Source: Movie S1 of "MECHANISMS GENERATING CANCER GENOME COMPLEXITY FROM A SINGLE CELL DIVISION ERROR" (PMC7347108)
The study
The authors induce chromosome bridges, strands of DNA that link the two daughter cells after an abnormal division, in cultured human cells. They use live imaging and sequencing to study what happens to the bridges and to the genome.

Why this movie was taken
To follow a bridge in cells whose movement is confined to a strip of fibronectin. RPE-1 cells (telomerase-immortalized human line) are plated on a "long" micropattern (20 × 300 µm); a companion movie uses a short one (20 × 100 µm). The way the bridge was induced is not stated for this movie. Single panel, widefield, 20x objective. Grayscale shows GFP-BAF, a reporter that labels chromosome bridges in live cells; contrast appears inverted, so darker means more signal. Cells outside the pair of interest may be in view. Blue arrowheads were added by the authors. The printed clock gives relative time, 0.0 to 7.5 hours, over 46 frames (about 10 min apart if evenly spaced). No scale bar.

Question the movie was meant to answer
How do the daughter cells and the bridge between them behave over time on a long micropattern?

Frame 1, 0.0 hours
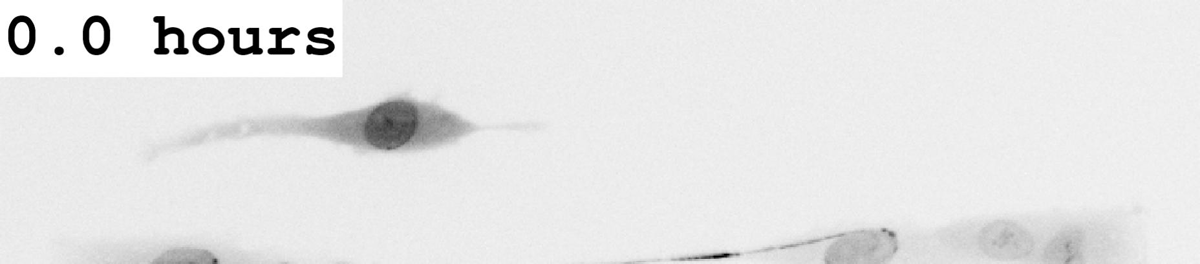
An RPE-1 cell is spread along a fibronectin strip and appears to be in interphase, before the division that would produce a linked pair. It has one smooth, oval nucleus and long, tapering processes at both ends, with no BAF-positive thread leaving it. Epithelial cells like this pull on fibronectin through integrin adhesions and actomyosin, and the strip limits that migration to one axis.

BAF is a small protein that binds and cross-links DNA and connects it to inner nuclear membrane proteins. Here GFP-BAF fills the nucleus with a slight rim, and fainter signal in the cytoplasm outlines the cell body. From other work, BAF collects strongly on chromosome bridges, where the nuclear envelope is often abnormal, so the reporter can reveal a thin DNA strand that bulk chromatin labels may miss.

A neighbouring cell at the edge of view already shows this: an intensely BAF-labelled thread, thickened along one stretch, runs up to its nucleus and along the nuclear margin. It is probably a bridge under tension, although the field cuts it off.

The experiment asks what happens when daughters have 300 µm in which to separate: whether migration stretches the bridge, and whether it persists or breaks.

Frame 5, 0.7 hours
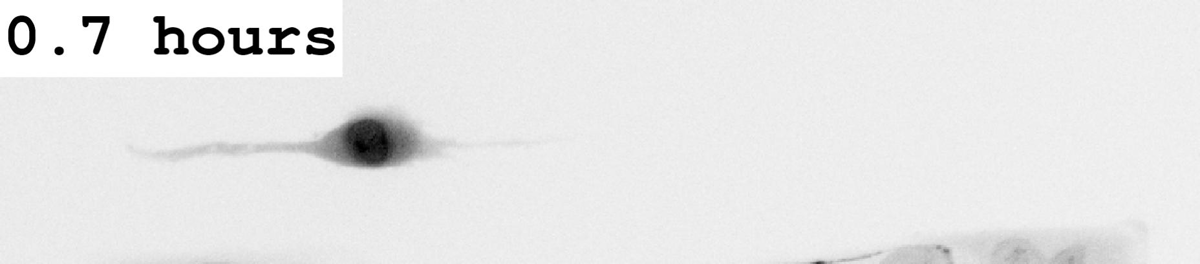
The cell is rounding up, probably to enter mitosis. Over about 40 minutes, and mostly after 0.3 hours, its body shortens and gathers around the nucleus while both processes thin but remain extended along the strip. In other adherent cells, mitotic kinases dismantle most focal adhesions as cortical actomyosin tension and osmotic pressure round the cell; the remaining tethers preserve a memory of the strip axis, which can orient the spindle.

The nucleus also becomes more compact and its GFP-BAF signal denser and patchier, which would fit prophase chromatin condensation. Some of that rise probably comes from a thicker cell, since widefield imaging sums signal through depth. BAF remains concentrated within a distinct nuclear border, so the envelope has probably not broken down. From other work, VRK1 phosphorylation releases BAF from DNA at mitotic entry, and that dispersal is not yet visible.

The neighbour's BAF-positive thread still reaches its nucleus.

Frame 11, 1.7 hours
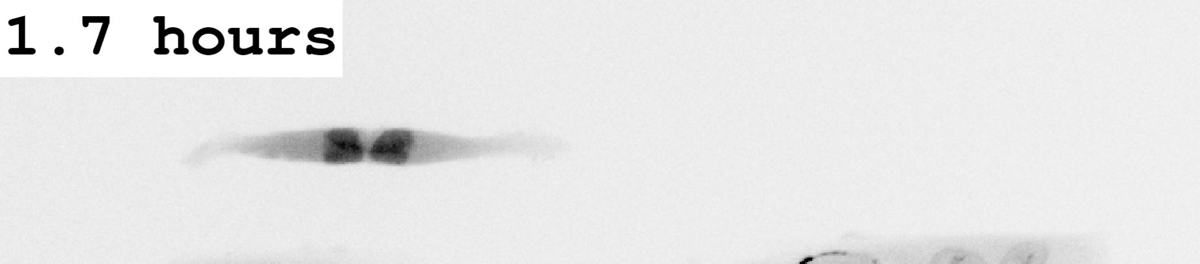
The cell has completed mitosis and divided along the strip, leaving two daughter nuclei side by side. Rounding finishes by 1.0 hours, when the nuclear border disappears into uniform GFP-BAF signal. This supports envelope breakdown and BAF release, although the saturated signal hides the chromosomes. Thin retraction fibres keep the cell anchored along the strip, probably helping to align the spindle.

Between 1.2 and 1.3 hours the chromosomes separate into two BAF-rich masses joined by a waist. At 1.5 hours each mass tapers to a point facing its sister, as expected if unresolved DNA still links them. BAF probably returns to chromatin as phosphatases reverse mitotic phosphorylation, helping envelope membranes enclose one nucleus per daughter.

By 1.7 hours the nuclei are broader and less intense while both daughters respread in opposite directions. A continuous bridge is not yet resolved in the narrow gap.

The neighbour's thread is now curved and thickened, perhaps because it has lost tension.

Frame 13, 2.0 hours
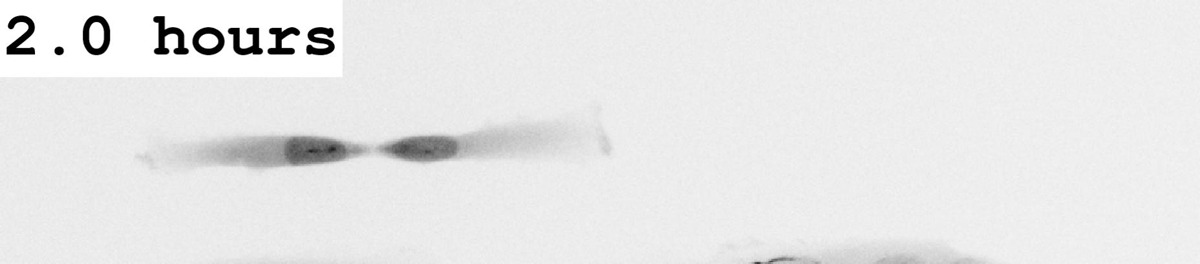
The daughters are now crawling apart along the strip, each in early G1 and polarised away from its sister. Their leading edges advance steadily through the interval, and one opens into a broad, fan-like lamella. The nuclei lag, then move: most of their separation comes after 1.8 hours, leaving their centres about twice as far apart as at 1.7 hours. Probably Rac-driven actin protrusion and new integrin adhesions pull each cell forward, with actomyosin then bringing its nucleus along.

Between them, the cytoplasm narrows to a thin neck, as expected of the intercellular bridge late in cytokinesis. The nuclei elongate and taper toward this neck, which fits traction on linking DNA, but squeezing by the narrowing cell body could do the same. GFP-BAF shows no distinct thread across the faint neck, so a chromosome bridge remains unproven.

Nuclear BAF is more even, apart from small axial foci, clearest in one daughter. These are probably remnants of the "core" patches where BAF concentrates in telophase, or possibly the root of a bridge.

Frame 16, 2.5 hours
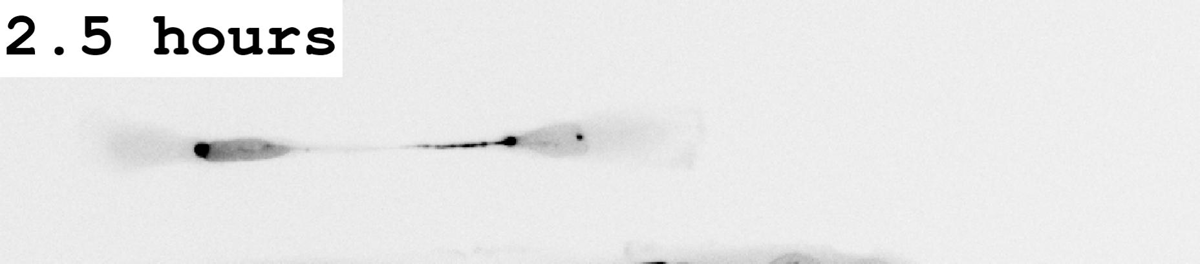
The daughters are joined by a chromosome bridge, and their nuclear envelopes are probably rupturing as they pull apart. By 2.5 hours, GFP-BAF abruptly coats a beaded thread running from one nucleus toward its sister, supporting the bridge that was unproven at 2.0 hours. Only about half the span is strongly labelled; the rest may still be enclosed by membrane, or may hold too little exposed DNA or available BAF.

The first sign came at the nuclei's outer poles, facing the direction of travel: one faint focus at 2.2 hours, both distinct by 2.3 hours, and one a large cap by 2.5 hours. From other work, cytoplasmic BAF floods onto DNA exposed by envelope rupture and recruits membrane and ESCRT-III for repair. BAF fades elsewhere, especially in the nucleus with the labelled bridge, fitting redistribution of a limited pool.

Nuclear separation nearly triples, fastest after 2.3 hours, although the leading edges advance only modestly then. Probably actomyosin hauls the nuclei forward against the bridge, straining their envelopes.

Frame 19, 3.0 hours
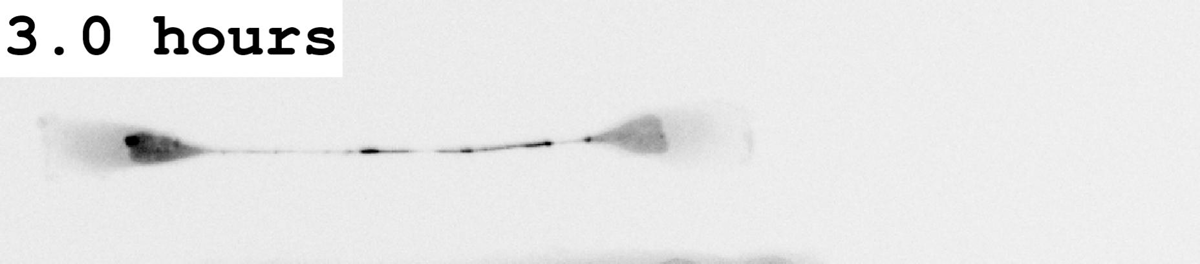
The daughters keep crawling apart and the bridge pays out between them without breaking. Tip to tip it lengthens by roughly three quarters, fastest before 2.7 hours. The nuclei move farther than their leading edges, so actomyosin is probably still drawing them forward. Both nuclei become blunt-fronted teardrops tapering into the thread, which supports traction by the bridge over simple squeezing.

GFP-BAF now marks almost the whole span, as unequal patches on a thin strand. A mid-bridge patch appears by 2.7 hours and stays nearly in place as the nuclei recede. By 3.0 hours a thin stretch separates the heavily labelled segment from the bead at one nucleus's base, so chromatin is probably being stretched or pulled out there.

That nucleus's outer focus fades, fitting repair of a small rupture. Its sister's cap persists but shrinks as its nucleus and cytoplasm gain BAF signal. BAF is probably redistributing as that rupture is repaired, though thicker cell shape could contribute.

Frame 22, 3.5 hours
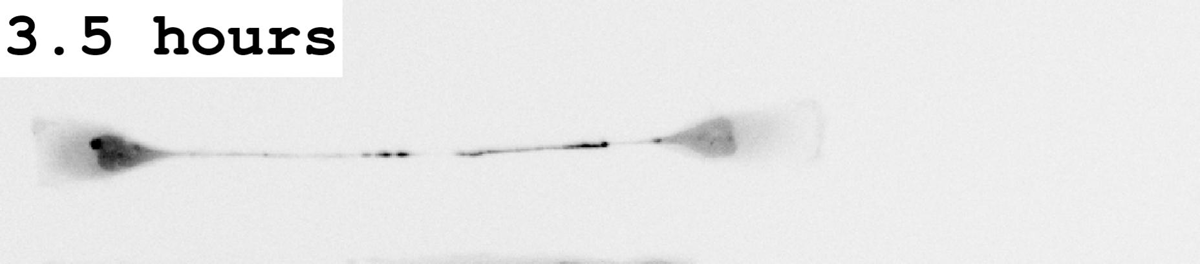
The bridge keeps lengthening, by roughly a quarter, but one daughter now does most of the pulling. The daughter with the BAF cap has a nearly stationary, squared-off front, probably at the end of its fibronectin strip, and its nucleus slows almost to a halt by 3.5 hours. Its sister's lamella advances steadily and its nucleus keeps pace, so the mid-bridge patch, steady until 3.2 hours, begins to drift toward that sister.

The bridge stretches unevenly. That patch separates into a few beads, and BAF nearly vanishes between it and the heavily labelled segment. Chromatin there is probably being drawn too thin to hold detectable BAF, though membrane could exclude it. A break is not evident: the flanking segments stay aligned without recoiling, and both nuclei still taper into the thread.

The capped nucleus becomes notched and lobed, with its cap a compact, protruding knob. Probably this is persistently BAF-coated, herniated chromatin, so the repair inferred at 3.0 hours remains uncertain.

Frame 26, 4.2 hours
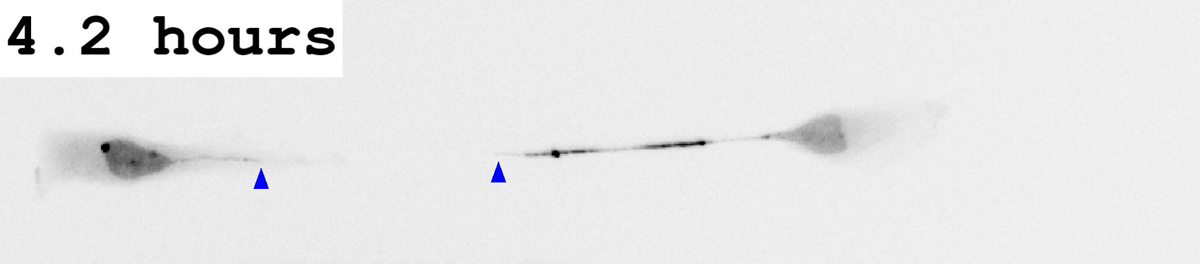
The chromosome bridge snaps between 3.8 and 4.0 hours, after one last stretch of about a tenth, to roughly 150 µm if the strip is 300 µm long. It fails between the capped daughter's pale strand and the mid-bridge beads. BAF along that stretch had just fallen by about a third and was by then as faint as the pale stretch on the beads' other side, so the chromatin there was probably thinning as it was pulled. By 4.2 hours the gap is much wider: the beads, which keep a short faint strand of their own, have moved toward the sister faster than its nucleus advances and condensed into a single spot. This recoil supports a break under tension rather than loss of BAF. The pale stretch noted at 3.5 hours held and shortened.

The sister's migration probably supplied much of the force, since it walked on steadily while the capped daughter stayed put. Local actomyosin contraction could add to it: in another movie of this study an actin-rich structure contracts just before a bridge breaks. Nuclease weakening of the DNA cannot be excluded.

The sister keeps the heavily labelled segment, so broken chromatin is probably shared unequally. Its nucleus neither surges nor loses its taper. The capped daughter retains a slack, wavy stub, with fainter BAF beyond it, and its nucleus rounds and drifts slightly inward, consistent with lost traction. Its BAF knob persists.

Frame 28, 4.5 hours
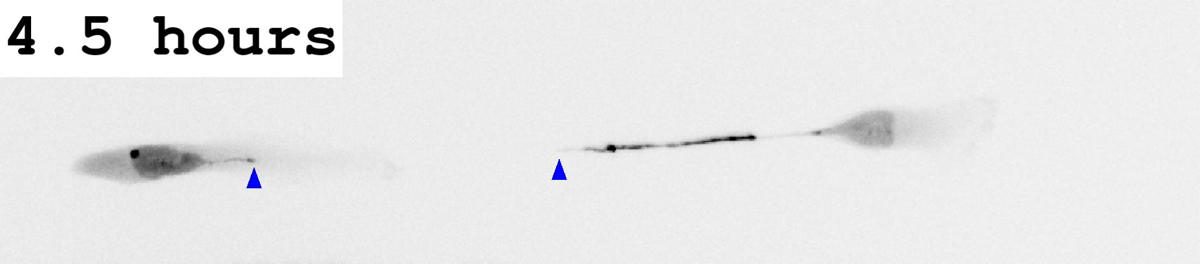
The capped daughter, freed from the bridge, is reversing direction. Its outer edge, pinned at the probable strip end, narrows after 4.2 hours and has pulled well inward by 4.5 hours, while a faint, blunt process advances toward its sister and its nucleus follows. Probably Rac-driven protrusion now dominates on the inner side and Rho-driven contraction retracts the old front. The fainter signal beyond its stub, noted at 4.2 hours, is therefore probably cytoplasm in this new front rather than bridge DNA.

Its stub shortens by nearly half because the nucleus moves toward an almost stationary tip. The chromatin is probably slackening or being drawn in, and BAF marks it only weakly. The nuclear BAF knob persists; the darker nucleus may partly reflect a thicker cell.

The sister keeps migrating outward, towing its heavily labelled remnant at nearly its own pace. Only the free end shortens slightly, and BAF becomes more continuous through the pale stretch, fitting relaxation of stretched chromatin. Its nucleus still tapers, so the remnant or narrow tail probably still exerts drag.

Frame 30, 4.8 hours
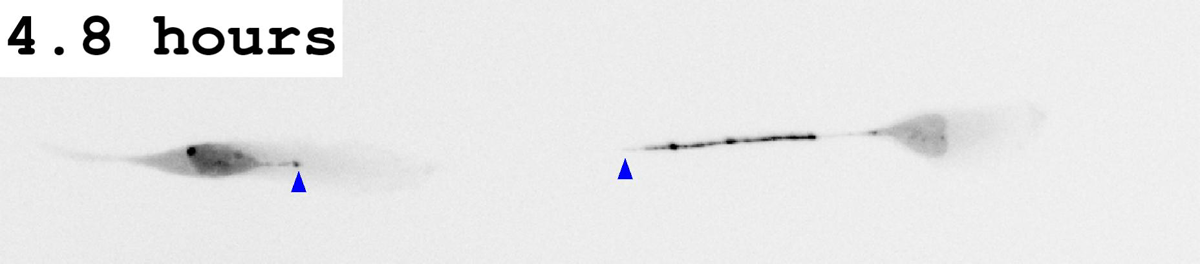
The capped daughter has completed its reversal and now migrates the same way as its sister, at about the same speed. Its nucleus follows the steadily advancing new front, and its outer side becomes a long, tapering tail, probably a rear still held by old adhesions while actomyosin contracts. The faint tail reaches beyond the rounded edge seen at 4.5 hours, so the retraction noted then was probably incomplete.

Its stub shortens by about a quarter before 4.7 hours, then holds its length while its tip, marked by a small BAF focus, travels with the nucleus. The stub has therefore stopped being drawn in and is now carried along. The BAF knob persists, now at the rear of the nucleus.

The sister keeps its long remnant, whose heavily labelled part barely changes length. That segment gains slightly on the nucleus before 4.7 hours as the pale stretch shortens, then keeps pace, suggesting that most elastic relaxation is over. Neither remnant is visibly reabsorbed or lost.

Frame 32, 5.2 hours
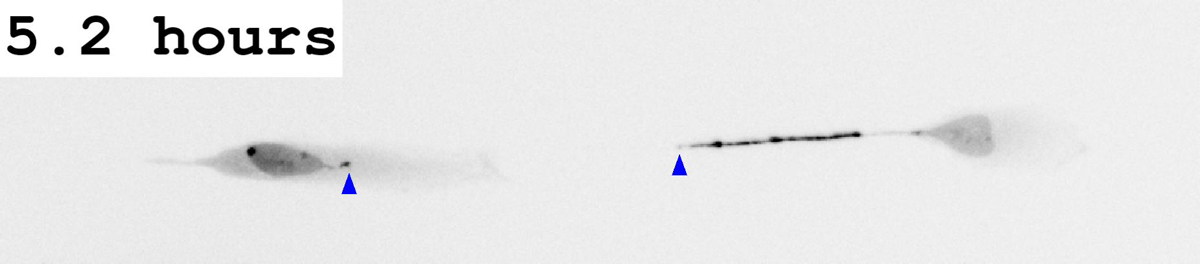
The capped daughter is now drawing its broken stub in again while it crawls after its sister. Its nucleus gains on the stub's tip, shortening the stub by about 40%, mostly after 5.0 hours. The tip BAF focus becomes denser and more compact while the strand behind it fades, as if slack chromatin is gathering at the broken end. This could reflect bending or envelope tension pulling the stub in. The stable length noted at 4.8 hours was therefore only a pause.

The same cell's rear is also letting go: its tail retracts slowly at first, then faster than the nucleus advances, probably as old adhesions release under actomyosin contraction. Its nucleus moves nearly half as far again as its sister's, and the BAF knob persists at the rear.

The sister tows a remnant whose labelled and pale stretches keep their lengths, which supports completed elastic relaxation and a firm attachment to the nucleus. The remnant gains about a fifth in BAF signal while the nucleus fades by about a tenth, so BAF is probably still moving onto the exposed DNA. The sister's faint leading edge slows after 5.0 hours, perhaps nearing the strip's end.

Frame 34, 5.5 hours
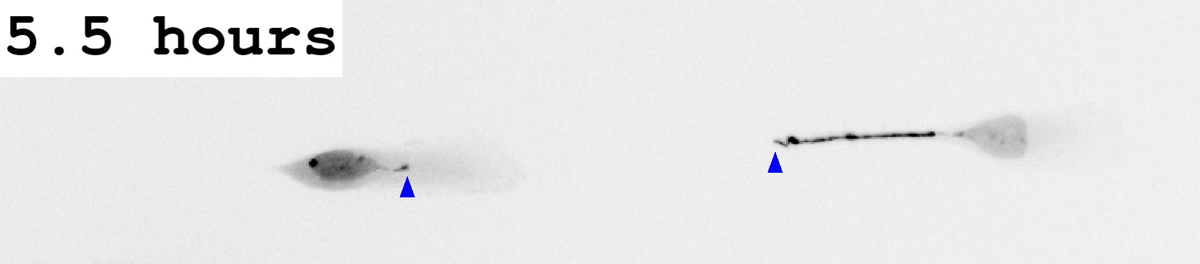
The sister is now hauling its long bridge remnant in. The remnant's free end gains on the nucleus, mostly after 5.3 hours, and by 5.5 hours the pale stretch near the nucleus has shortened by about half while the heavily labelled segment shortens only modestly. At the same time its free tip folds into a small hook. Chromatin under tension would stay straight, so the tip is slack, probably buckled as the cell's narrow tail detaches and contracts around it. Drawing of pale chromatin toward the nucleus could contribute. The relaxation I called complete at 5.2 hours was therefore not the end of shortening. By 5.5 hours the sister's faint front has reached a sharp limit about 15 strip widths from where the capped daughter stalled, which matches a 20 × 300 µm strip, so it is very probably at the far end. Its nucleus still moves forward behind it.

The capped daughter's rear tail snaps in by 5.3 hours, then the rear follows the nucleus, as expected once old adhesions release. Its nucleus outpaces its own front and its sister's nucleus, carrying the knob and a stub of nearly constant length, so drawing-in has paused again.

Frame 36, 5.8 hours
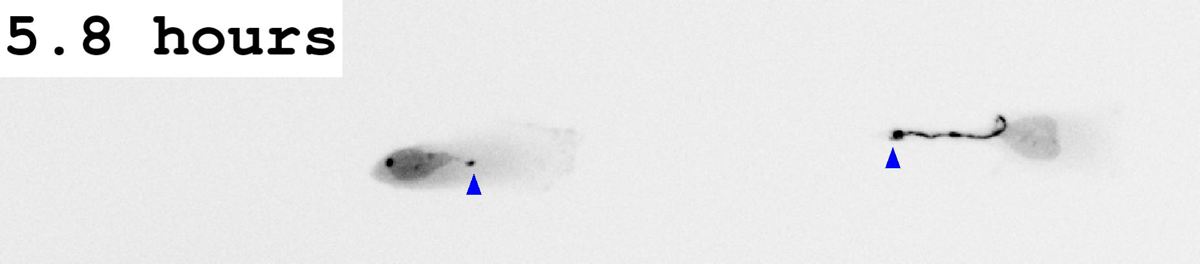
The sister is compressing its bridge remnant against its own nucleus. The remnant's span shortens by about 40%, in two phases. By 5.7 hours the pale stretch has almost disappeared while the heavily labelled segment stays straight and close to full length, and the hooked tip has packed into a dense spot. By 5.8 hours that segment is wavy and curls sharply beside the nucleus. Chromatin being reeled into the nucleus should stay taut, so this buckling favours a contracting cell rear pushing the remnant forward. Little labelled DNA appears to be lost or absorbed. The nucleus becomes rounder and less tapered, fitting lost drag from the remnant. The sister's front stays at the limit it reached by 5.5 hours while its nucleus and rear keep coming forward, so the cell shortens against what is very probably the strip's end.

The capped daughter keeps following, its nucleus moving more than twice as far as its sister's. Its rear closes in behind, while the knob persists and the stub shortens only slightly, its tip now a compact BAF focus.

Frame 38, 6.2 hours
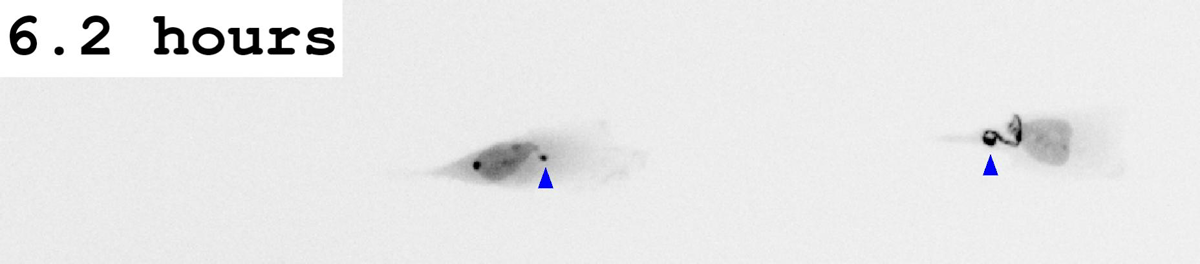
The sister is crumpling its bridge remnant into a compact tangle beside its nucleus. The remnant's span falls by roughly 70%, fairly steadily: the curl at the nuclear base first opens into a larger loop, then folds against the nuclear margin by 6.2 hours, while the free tip coils into a small ring. The coils lie outside the rounded nucleus, so folding explains most of the shortening. BAF signal on the remnant also falls by about a third while the nucleus gains about as much in proportion and the whole cell's signal stays level. Some BAF, perhaps with chromatin, is therefore probably moving into the nucleus, although overlapping coils and a thicker cell exaggerate this. The remnant's tip runs ahead of a thin cytoplasmic tail that retracts more slowly, which refines the 5.8-hour view: the tail's end is not pushing directly. Squeezing by actomyosin along the tail, forward cytoplasmic flow, or motor-driven transport are possible.

The sister's nucleus barely moves behind a nearly stationary, squared front, supporting arrest at the strip's end. The capped daughter keeps advancing, its nucleus moving several times farther. Its rear draws out into a new tapered tail, probably a lingering adhesion. Its stub shortens by roughly half as the nucleus nears the BAF-marked tip; the rear knob persists.

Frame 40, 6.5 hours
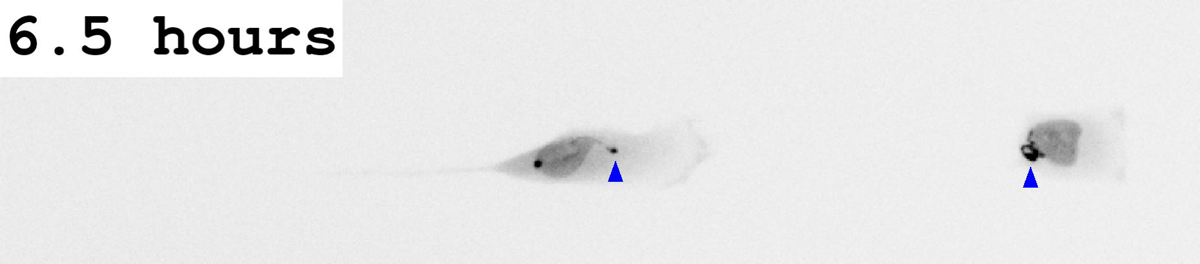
The sister has packed its broken bridge into a compact BAF-coated tangle against the rear of its nucleus, mostly by 6.3 hours. The thin tail that had lagged behind the remnant disappears in that same step, so its last adhesions probably released and the contracting rear helped push the DNA forward. The tangle then shrinks: by 6.5 hours the coils along the nuclear margin are reduced to a short thread beside one small ring, and the labelled area is about 40% less than at 6.2 hours. The nucleus gains over 40% in BAF density while the cell's total barely changes, so BAF is moving from the remnant to the nucleus. Chromatin may be drawn in with it, or BAF may simply be released; tighter coiling and a thicker cell also contribute. The sister's front stays fixed, and its nucleus advances only slightly, mostly before 6.3 hours, again fitting arrest at the strip's end.

The capped daughter still crawls steadily toward it, trailing a very long, thin tail that is probably held by an old adhesion. Its stub tip now slightly outruns the nucleus, and the strand between them becomes visible and longer, so drawing-in has stopped and partly reversed. Forward cytoplasmic flow or cytoskeletal attachment may be pulling the tip. The rear knob persists.

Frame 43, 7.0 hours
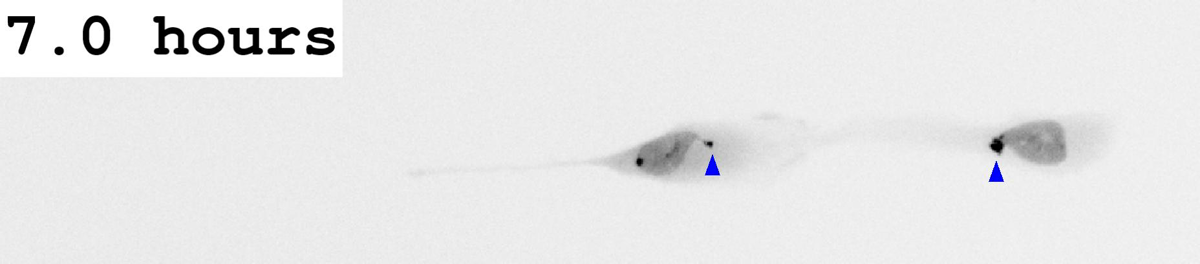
The sister has now reversed direction, as the capped daughter did after the bridge broke. Its outer front stalls, then softens and withdraws slightly, while a broad, faint process shoots out on the tangle's side, barely detectable at 6.7 hours but long by 6.8. This supports arrest at the strip's end followed by repolarisation, probably with Rac-driven protrusion moving to the former rear. Its nucleus follows from 6.7 hours.

The BAF-coated tangle closes from a ring into a dense spot and now leads, moving farther than the nucleus, which again tapers toward it. The remnant is therefore still mechanically attached to the nucleus; probably cytoskeletal forces or cytoplasmic flow draw it forward, though a narrowing cell body could also shape the nucleus. Its labelled area falls by a further third, so the shrinkage seen at 6.5 hours continues. Compaction could account for this, because the spot is saturated and stacked DNA would be hidden; nuclear BAF no longer rises clearly, which gives no added support for uptake.

The capped daughter advances steadily with its knob and a stub of nearly constant length, while its tail's far end retracts. By 7.0 hours the sisters' fronts meet or overlap, but a shared junction cannot be judged.

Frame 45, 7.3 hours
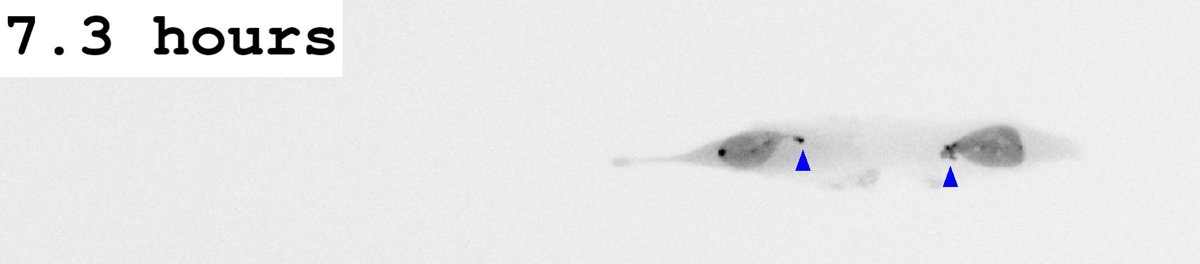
The sister's bridge remnant abruptly loses most of its BAF. By 7.2 hours the dense spot has become a faint, branched cluster of small foci with less than half its earlier signal, and by 7.3 hours it is fainter still. The nucleus stays as sharply outlined as before and the capped daughter's knob keeps its strength, so lost focus is not the cause. The chromatin may have been drawn into the nucleus, which gains slightly in BAF; BAF may have been released from it; or some DNA may have been degraded or broken off. The residue stays at the nuclear taper and keeps pace with the nucleus, so it is probably still attached.

The sisters are meanwhile converging head-on, and neither is visibly repelled by contact. The distance between their bridge remnants roughly halves. The capped daughter's nucleus supplies most of this at first but then slows, while the sister's speeds up. The sister's former front, now its rear, tapers and retracts mainly after 7.2 hours, supporting completed repolarisation. The capped daughter's thin tail shortens by more than half, fastest in the same step, as expected when old adhesions release under actomyosin contraction. Faint cytoplasm fills the space between the nuclei, so the cells probably overlap or abut, but their boundary is unresolved. The capped daughter keeps its knob and a slightly longer stub.

